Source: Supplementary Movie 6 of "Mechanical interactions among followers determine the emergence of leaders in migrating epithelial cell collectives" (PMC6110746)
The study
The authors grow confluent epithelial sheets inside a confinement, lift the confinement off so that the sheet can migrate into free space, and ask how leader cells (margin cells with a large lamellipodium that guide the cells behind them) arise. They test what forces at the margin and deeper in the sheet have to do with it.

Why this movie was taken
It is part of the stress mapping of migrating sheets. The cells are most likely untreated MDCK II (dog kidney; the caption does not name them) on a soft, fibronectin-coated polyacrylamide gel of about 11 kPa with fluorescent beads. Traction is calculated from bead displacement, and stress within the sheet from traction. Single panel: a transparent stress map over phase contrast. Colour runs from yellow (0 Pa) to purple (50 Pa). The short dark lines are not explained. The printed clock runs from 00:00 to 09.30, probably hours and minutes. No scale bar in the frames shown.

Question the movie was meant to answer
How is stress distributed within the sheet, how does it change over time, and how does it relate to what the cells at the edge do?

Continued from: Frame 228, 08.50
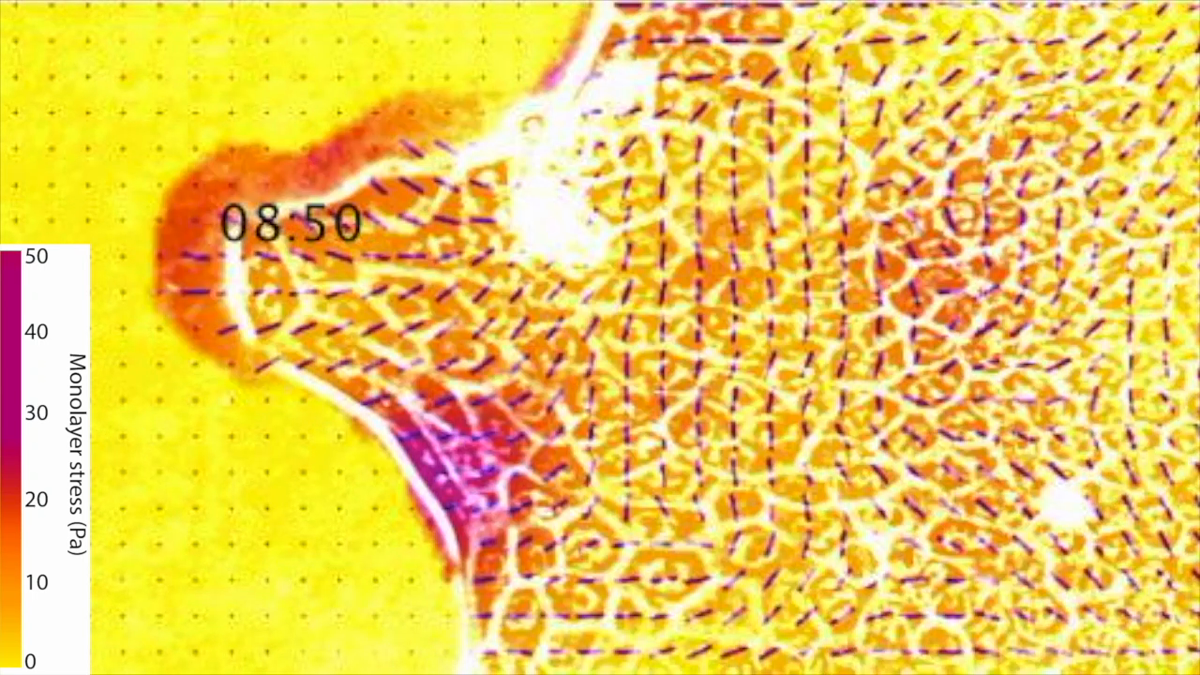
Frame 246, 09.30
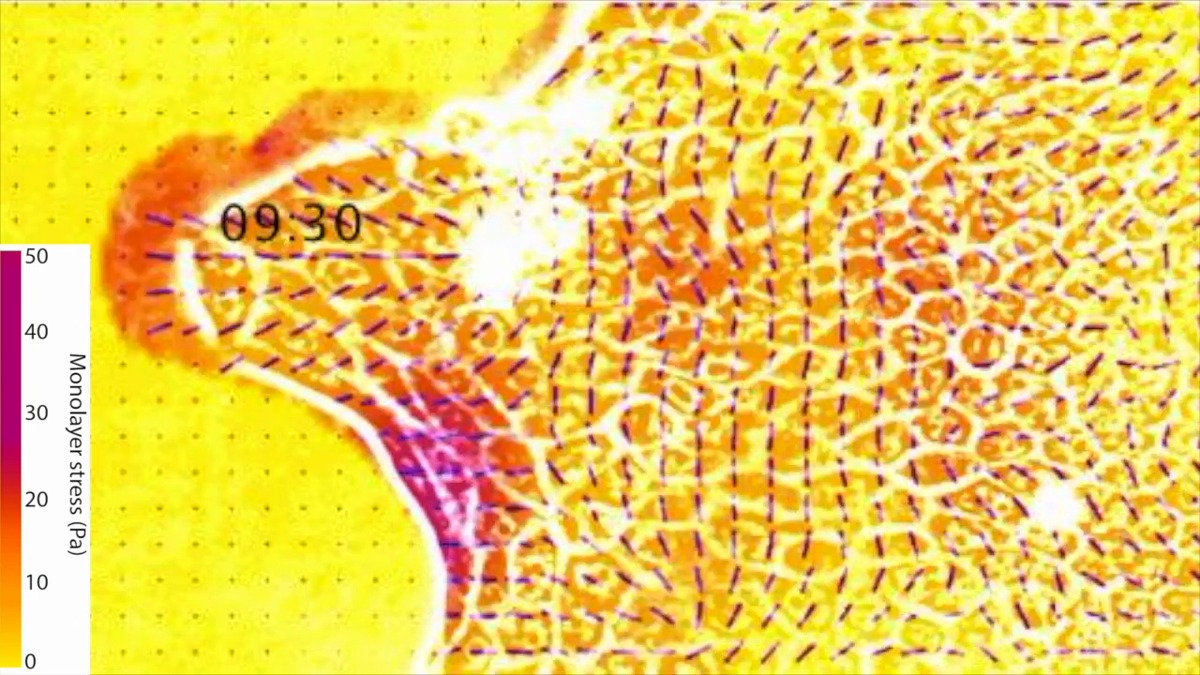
The outgrowth ends the movie still advancing under low tension, while the loaded cells at its lower base have not produced a second leader. The leader's body moves steadily and then speeds up after 09:20; the mapped tip follows in coarser steps. Stress in the lamellipodium stays near 15 Pa, with a brief, slightly higher spot at its upper front at 09:00, and the body stays below 10 Pa. The traction map of this field still shows strong pull on the gel under the leader's body, so low stress in the sheet does not mean a weak grip.

The lower-flank patch is largest around 09:00, then shrinks and eases to about 25–27 Pa, with its cells drawn out along the concave edge. The margin below moves forward faster, so these cells may be stretched between two advancing fronts. However, most lines there cross the edge, which fits tension between the edge and the followers gripping the gel behind better than an edge actin cable. High stress alone thus does not promptly trigger a lamellipodium, although the first patch lasted over two hours before a leader emerged.

Behind the outgrowth, followers reach about 15 Pa at most by 09:30 with transverse lines, a mild late rise that gives no sign of strong towing. Overall, follower tension preceded this leader, but causation remains unproven.

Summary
The epithelial sheet shares actomyosin tension through cell-cell junctions while its cells grip the gel through integrin adhesions. At 00:00 it was compact but unevenly loaded, highest along the middle and lower margin. By 01:10 load had gathered in followers behind the middle edge, and it stayed there for over three hours, regrowing from 02:20 to 03:00. A likely leader appeared beside this patch at 03:40 and spread a large lamellipodium at 04:20, probably through Rac and Arp2/3. From 04:40 to 05:10 the follower patch collapsed while stress in the leader rose to about 27 Pa or more, the top of what the colour scale can resolve. The leader's body then advanced steadily behind a lamellipodium of varying length, building a multicellular outgrowth. Followers a few rows behind mostly held less than 10 Pa with transverse lines, although tension spread backward at 06:20–07:10. After 07:40 leader stress fell to about 20 and then 15 Pa, yet advance continued. From 08:30 the lower base of the outgrowth became loaded, without producing a second leader by 09:30.

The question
The movie answers this partly. Its description of stress is fairly clear: 00:00 and 01:10 show patchy loading before any leader, 03:40–04:20 show the leader emerging beside loaded followers, 04:40–05:40 show high stress moving to the leader, and 08:00–09:30 show advance under low stress. This order fits followers pulling on the margin before a leader forms. It does not prove cause: this is one leader, the peak lay beside it, and the paper's traction map of the same field (Supplementary Movie 4) shows margin cells at that corner pulling strongly on the gel from about 01:00, more than two hours before the lamella. The loaded lower base without a leader shows high stress does not promptly suffice. Peaks above about 27 Pa cannot be ranked, values in lamellipodia depend on boundary assumptions, and the outline of the front moves in coarse steps, so short stalls and jumps of the tip are not reliable.

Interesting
First, both high-stress patches, the early one and the lower base at 08:50–09:30, lie over cells that pull little on the gel, with strong traction beside or just behind them. At the lower base most lines cross the edge. Tension there is probably passed through junctions from gripping followers, rather than held by an actin cable along the edge. Moderate confidence. Image actin and myosin, and laser-cut along and across the edge.

Second, the outgrowth veers toward its upper flank, which carries lamella while the lower flank stays mostly smooth (05:40–09:30). Polarised Rac activity, or a cable restraining protrusion along the lower flank as in other epithelial fingers (PMC5664975), could steer it. The asymmetry is clear, its cause a guess. Use a Rac biosensor, or photoactivate Rac on the lower flank.

Third, the leader advances after its stress falls, yet it keeps pulling strongly on the gel, and several follower rows pulled rearward alongside it. Forming a leader may need more tension than maintaining one, because the followers then crawl for themselves. Moderate confidence. Ablate followers or locally inhibit myosin before and after the leader emerges, across many leaders.

